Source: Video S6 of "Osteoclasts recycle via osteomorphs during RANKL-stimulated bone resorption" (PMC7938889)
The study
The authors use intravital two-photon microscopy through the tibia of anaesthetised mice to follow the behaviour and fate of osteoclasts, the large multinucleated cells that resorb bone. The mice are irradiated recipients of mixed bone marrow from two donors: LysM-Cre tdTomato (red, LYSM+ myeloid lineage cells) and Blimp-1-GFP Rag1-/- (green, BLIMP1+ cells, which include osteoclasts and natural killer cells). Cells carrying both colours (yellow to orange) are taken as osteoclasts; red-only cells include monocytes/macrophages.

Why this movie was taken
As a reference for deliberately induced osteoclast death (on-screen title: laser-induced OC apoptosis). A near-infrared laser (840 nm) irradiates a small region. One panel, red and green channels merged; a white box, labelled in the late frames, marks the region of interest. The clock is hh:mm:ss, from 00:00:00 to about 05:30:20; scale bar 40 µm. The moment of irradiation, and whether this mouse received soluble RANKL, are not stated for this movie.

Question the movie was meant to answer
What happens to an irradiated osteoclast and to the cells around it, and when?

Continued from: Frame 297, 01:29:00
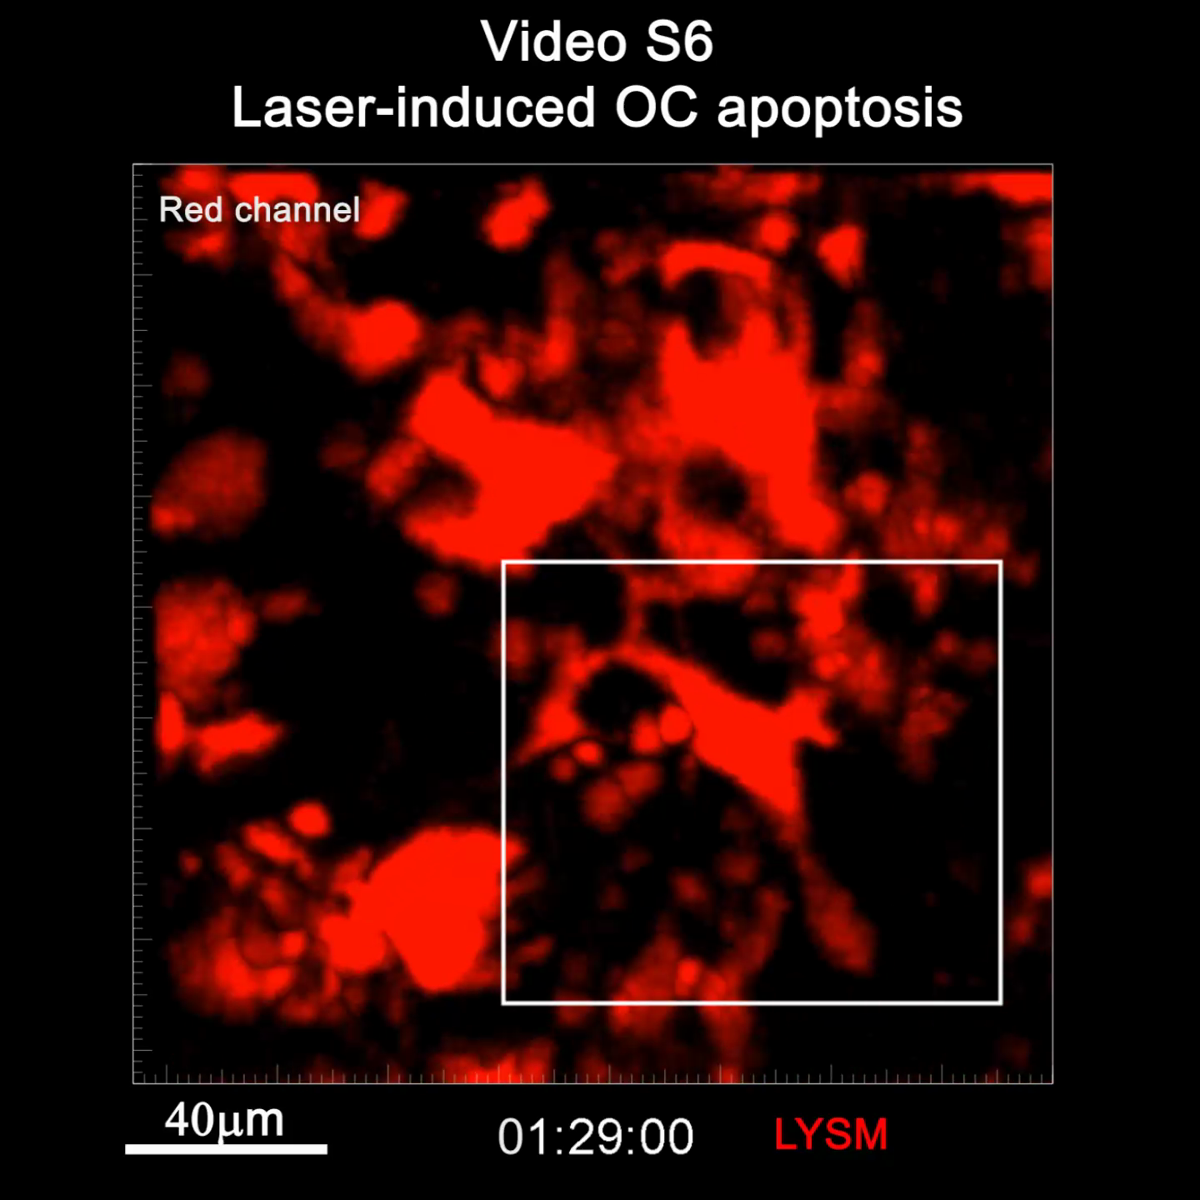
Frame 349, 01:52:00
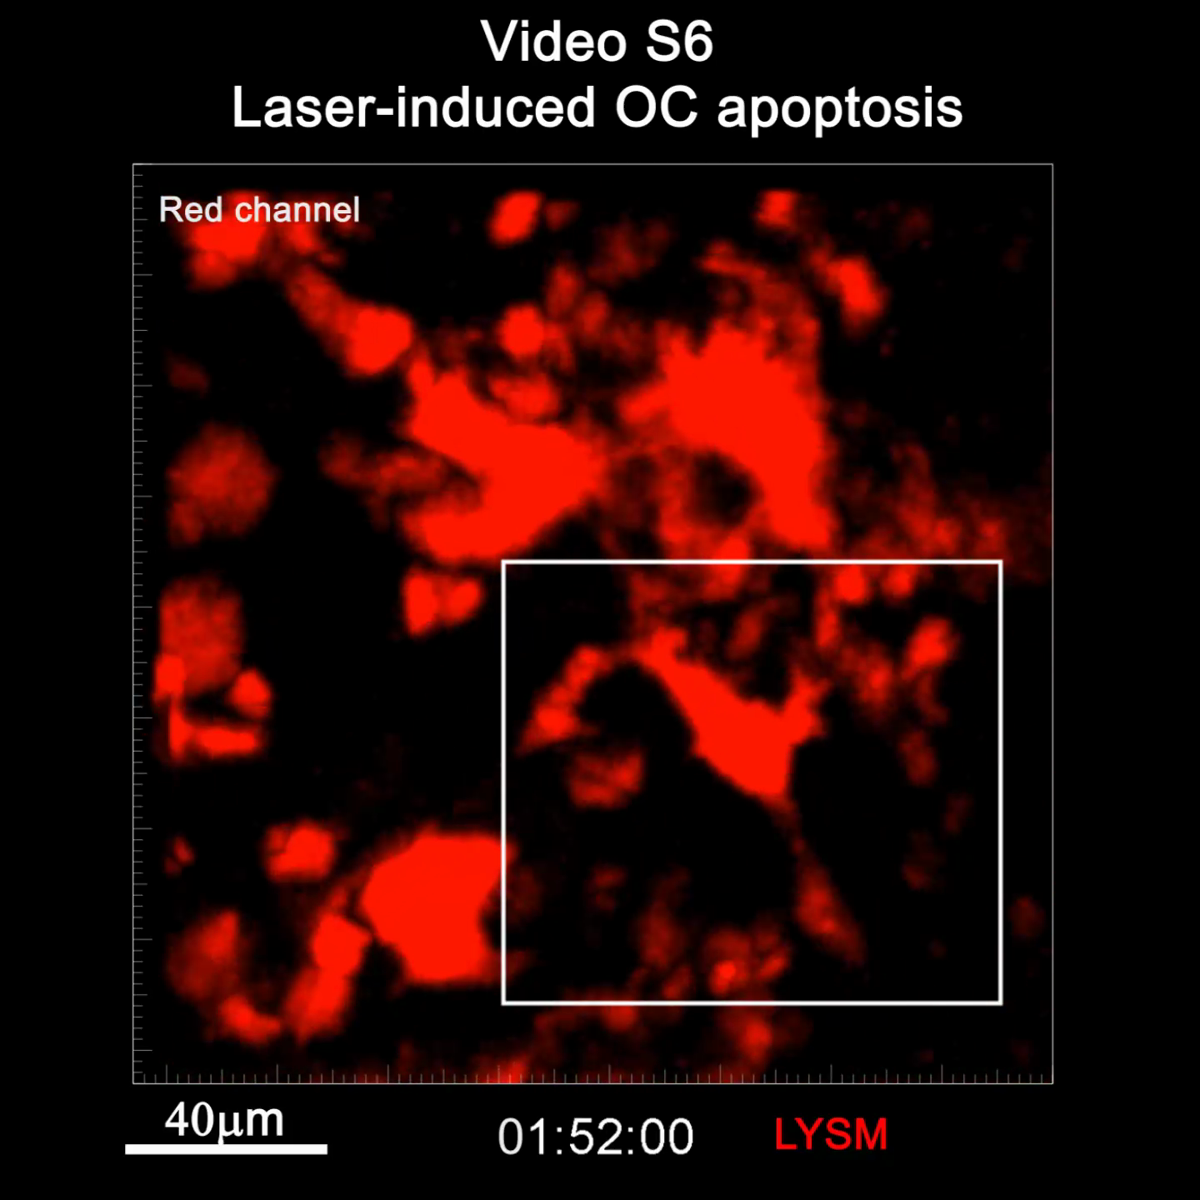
The boxed osteoclast is thinning at its extremities while its body holds, so it still shows no overt apoptosis. Its long process narrows to a thread at the neck and its swollen end dims, yet the tip stays about 35 µm from the body, so I see attenuation rather than the retraction I considered earlier. The arm around the dark gap stays continuous until about 108 minutes, then becomes faint at its bend and beaded beyond it. Cytoplasm draining back as the cytoskeleton weakens could do this, as could ordinary remodelling or a focal shift.

The small LYSM+ bodies touching the osteoclast leave by about 105 minutes, leaving one dim cluster under the arm. Such brief contact suits passing myeloid cells, and nothing shows them engulfing the osteoclast. Others still cluster along the lower osteoclast, and a bright pair appears beneath the upper left one, so traffic is not confined to the box.

The upper right osteoclast, outside the box, loses most of its arched arm by 100 minutes, and only faint strands reappear. Arm loss alone therefore cannot identify laser injury.

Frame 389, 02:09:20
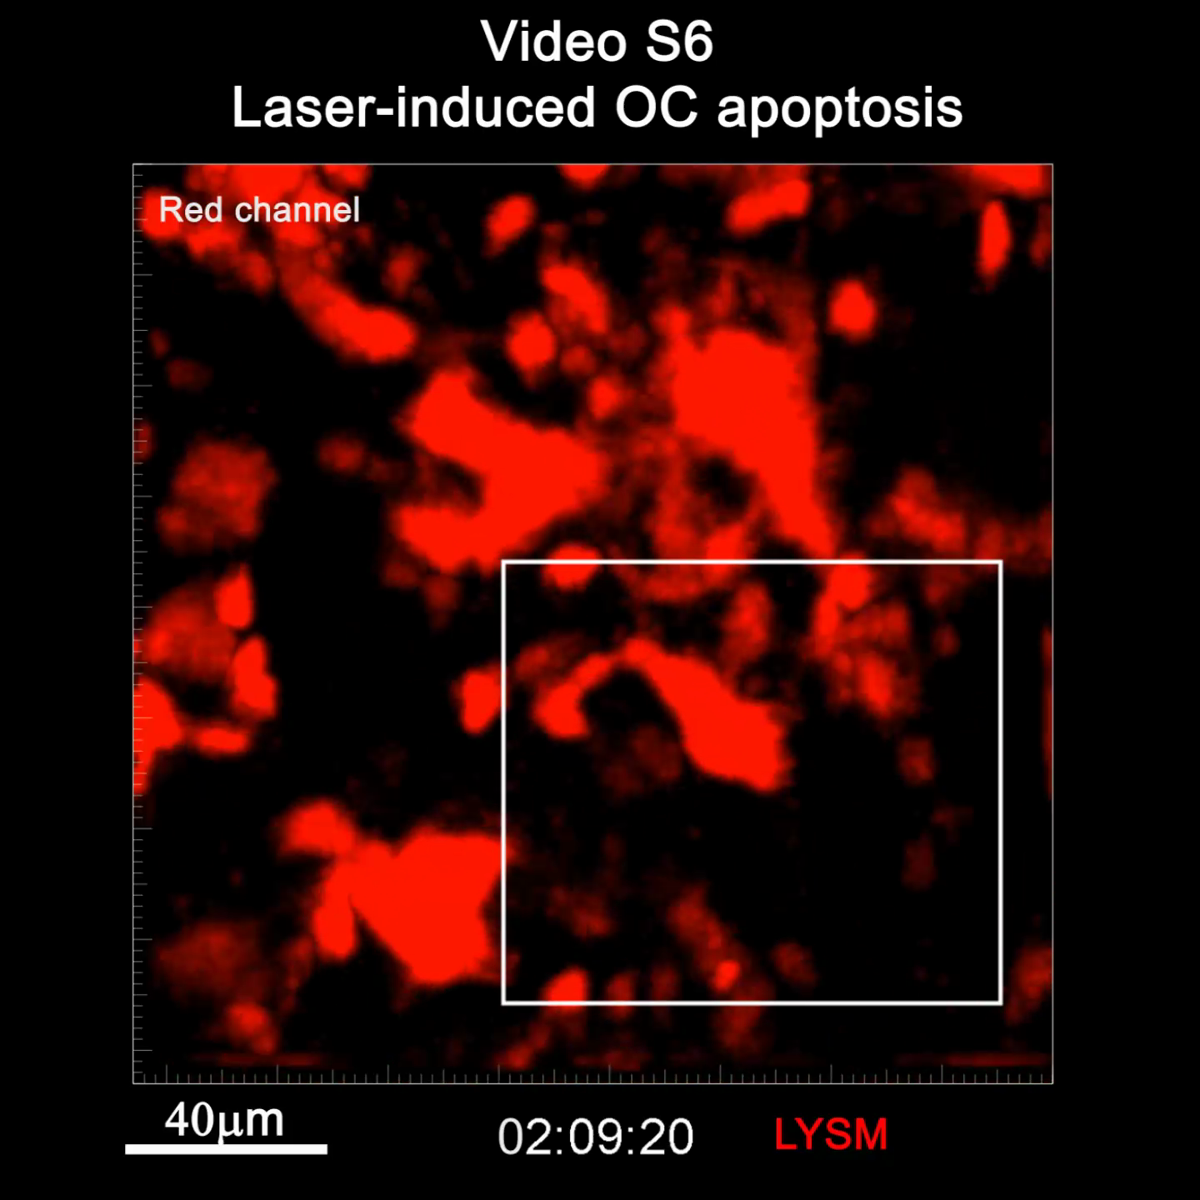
The boxed osteoclast is becoming more compact while its body stays filled with LYSM-tdTomato and free of blebs or fragments. Its long process keeps a thread-like neck until about 117 minutes. Its swollen end then fades, with the visible tip drawing in from about 35 µm to little more than 20 by 122; a short stub remains at 124–126, and by 128 both process and side arm are gone. This happens stepwise and before the view jumps at 129 minutes, so real loss is more likely than a change in depth. Failing adhesion with actomyosin retraction would explain it and could be early injury, as could ordinary remodelling; severing of the swollen end remains possible.

The arm around the dark gap is continuous again, and finishes thicker and blunt-tipped, so the beading I described earlier was not lasting breakdown.

LYSM+ cells repeatedly touch and leave the lower osteoclast without clear fusion. The bright pair beneath the upper left osteoclast separates and reshapes, and probably one member ends beside the boxed osteoclast's arm, about 20 µm from its start. That suits myeloid crawling, but one cell does not establish recruitment.

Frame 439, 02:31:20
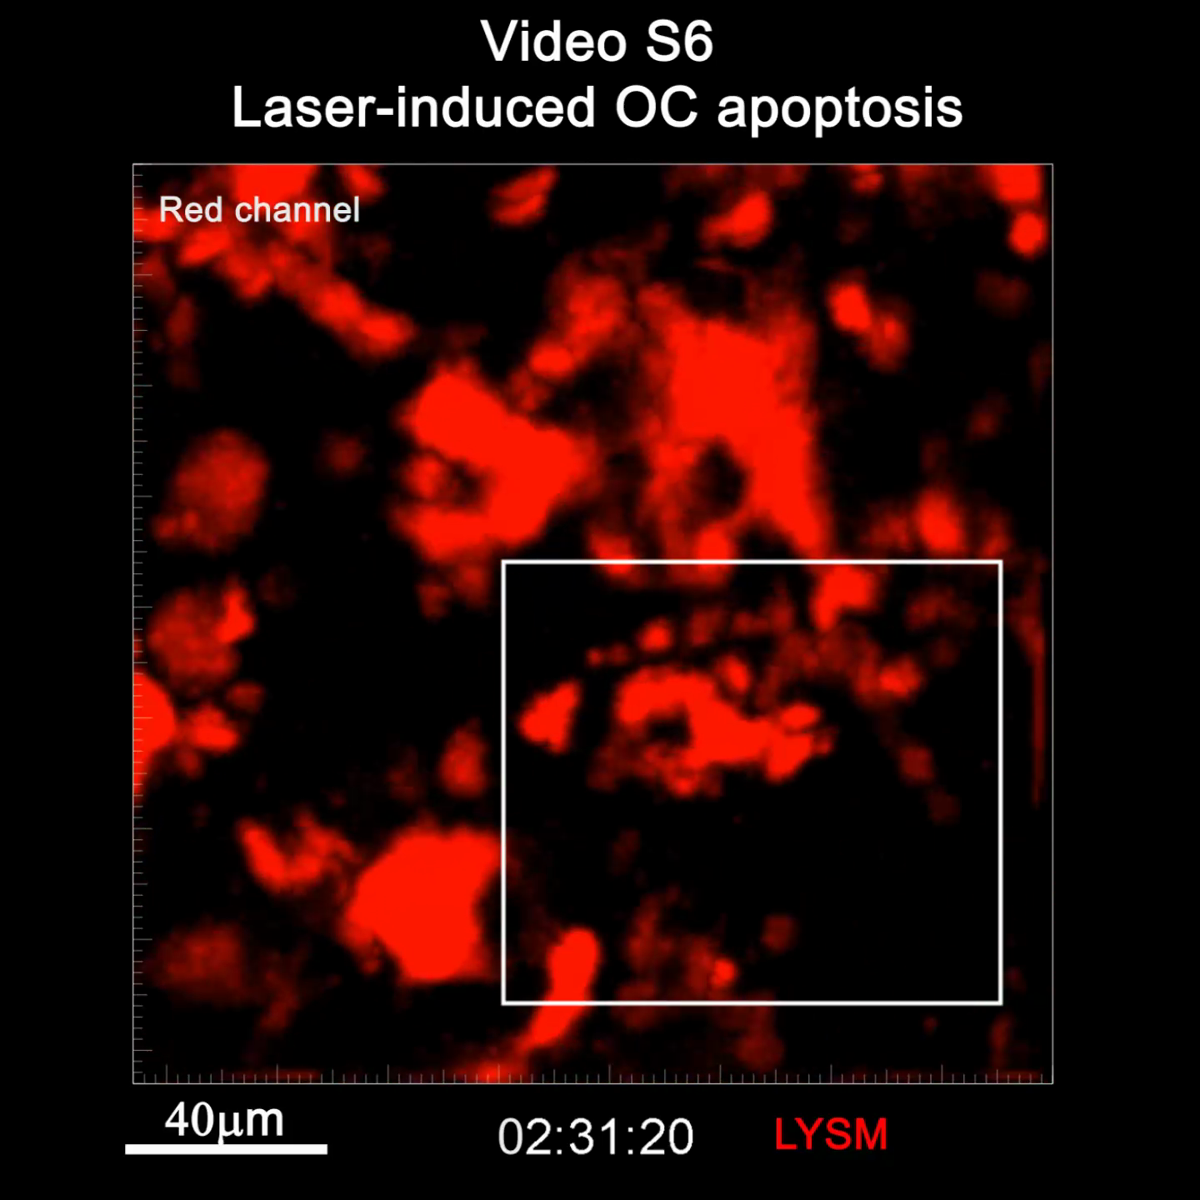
The boxed osteoclast is now breaking up at its surface, the first change in this movie that looks like apoptosis rather than arm remodelling. Its arm nearly parts from the body at 132–134 minutes, reconnects thinly, and is lost by 138, leaving a rounded body of about 10 µm near the old tip. At 139 minutes a rounded LYSM+ cell, with a second close behind, stands beside the osteoclast's lower flank; the pair gives way to one body of about 11 by 14 µm, which presses against the osteoclast at 142 and can no longer be told apart from it at 143. The margin is ragged from that minute. The compact core, steady at about 360 µm² until then, falls to about 200 by 148, and at 151 minutes the cell is lumpy around a dark hole with a string of bodies, many only 3–6 µm, along its upper side.

Caspase-driven cleavage of the cytoskeleton with actomyosin blebbing would probably produce such pieces. The close contact just before could be a phagocyte sensing a dying cell or coincidence; it does not show that the visitor caused death, and no engulfment is resolved. Some bodies may be myeloid cells.

The lower osteoclast keeps a smooth, solid body as LYSM+ cells come and go, so fragmentation appears confined to the box so far.

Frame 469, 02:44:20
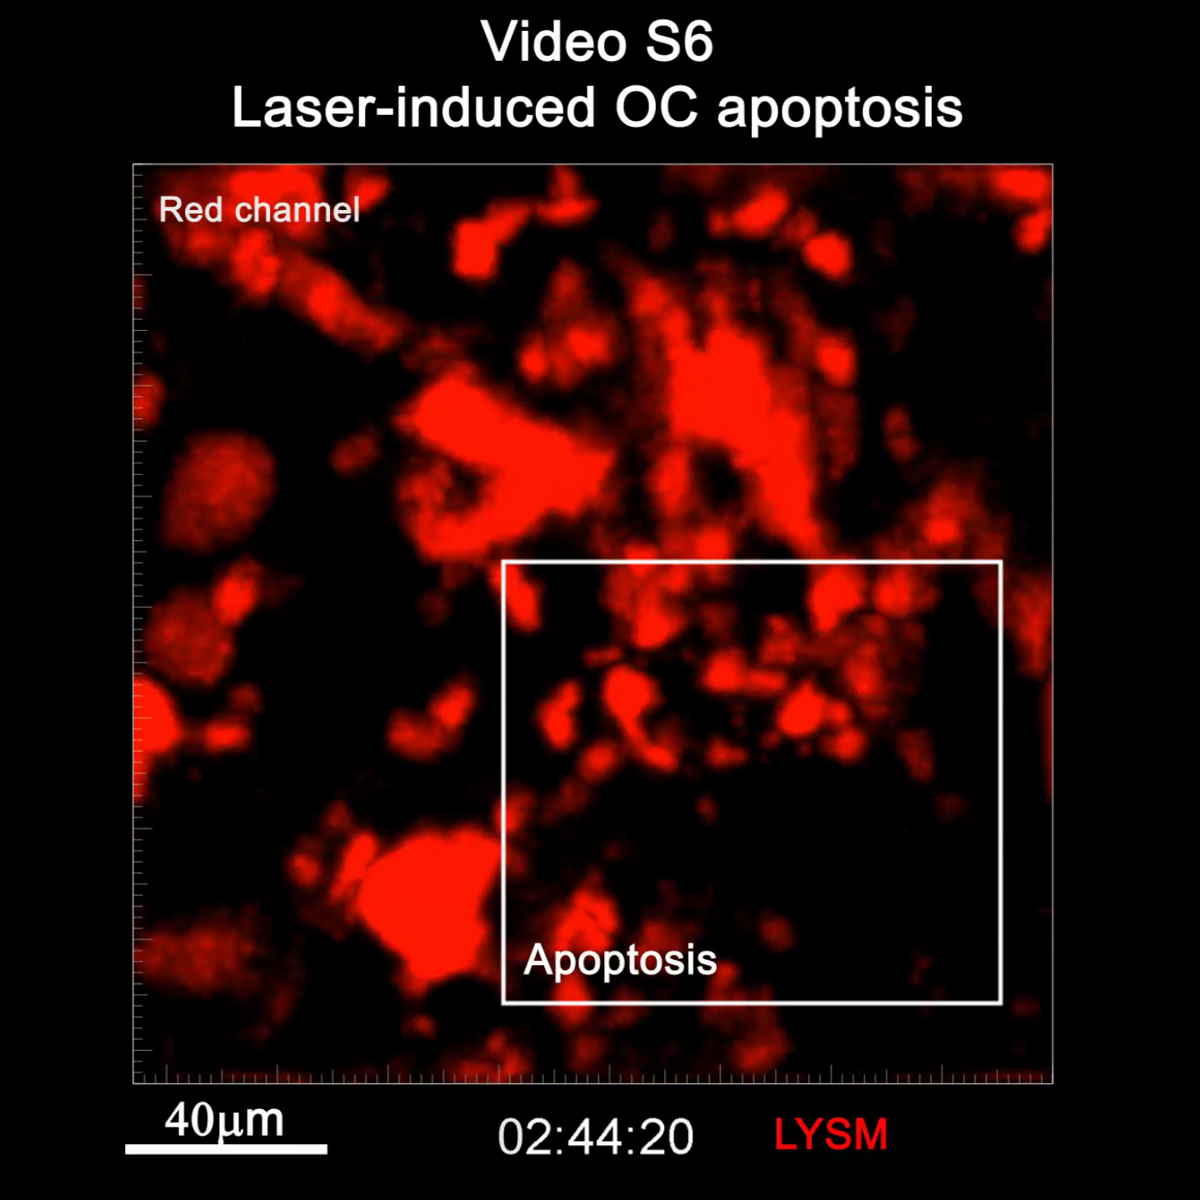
The boxed osteoclast now comes apart, in the movie's clearest sign of apoptosis. Its body around the hole opens by 154 minutes, leaving a rounded lobe of roughly 10 µm beside a C-shaped remainder. That remainder is still bulky at 157 minutes but has broken up by 160, when the authors' "Apoptosis" label is present. By 164 minutes separate bodies, from tiny beads to a tadpole-shaped piece about 20 µm long, occupy its place. Many stay bright with LYSM-tdTomato, so sealed membranes probably still enclose cytoplasm, which suits caspase-driven dismantling better than lysis. Irradiation time remains unknown, so the delay from injury cannot be measured.

LYSM+ cells move among the pieces, and some bodies may be myeloid cells. A mottled cell below the osteoclast appears, disappears and reappears, or different cells pass through. More bodies cluster on the upper side by the end, compatible with recruitment, but no engulfment is resolved.

The lower and upper left osteoclasts stay solid. The upper right one narrows and dims along one side without breaking up.

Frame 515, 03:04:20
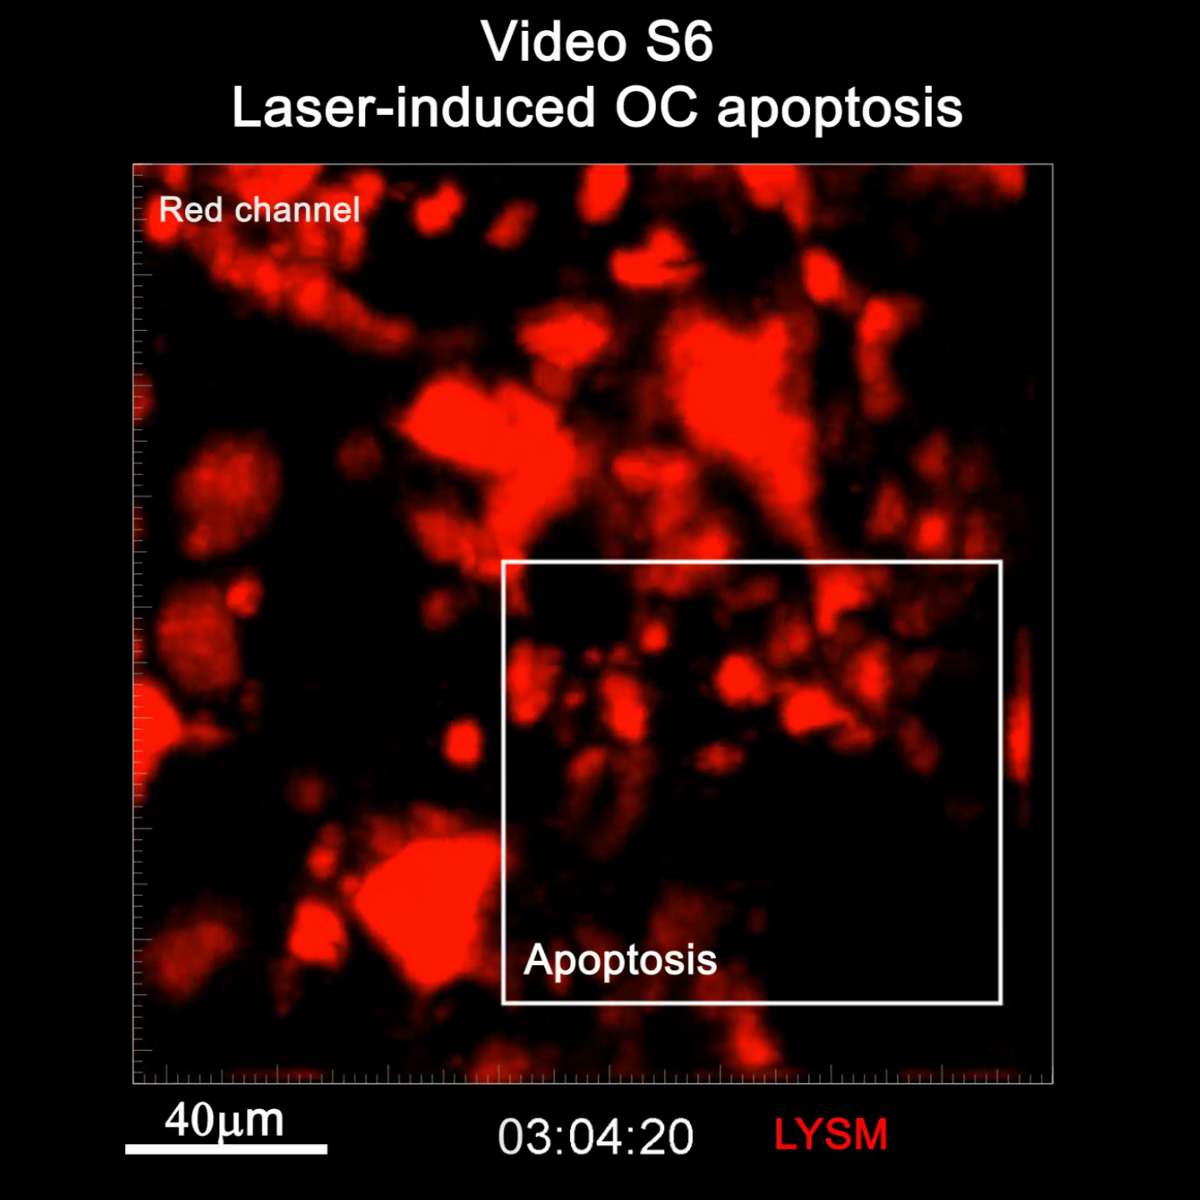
The dead osteoclast's remains persist and are pared down rather than swept away. Three larger pieces hold their places near the box's middle, which suits inert apoptotic bodies better than crawling myeloid cells and supports my earlier reading of fragmentation. They stay bright, so their membranes probably still retain LYSM-tdTomato, but the brightly labelled area left where the cell lay falls by about a third, from roughly 230 to 160 µm², while the lower osteoclast does not dim. The tadpole-shaped piece keeps its tail to about 174 minutes but ends as a stub about 15 µm long, and the fine beads around it thin out. Phagocytosis or further splitting could do this. LYSM+ bodies crowd the tadpole piece at about 178 minutes, a plausible setting for efferocytosis, but no engulfment is resolved.

Outside the box, an elongated LYSM+ cell forms at 168 minutes and is gone by 172, typical of fast crawling. The upper left osteoclast loses its V shape only by 184 minutes, its lower arm dimming into lumps; remodelling or a focal shift is likelier than spreading death, since its main body stays solid. The lower and upper right osteoclasts also keep solid bodies.

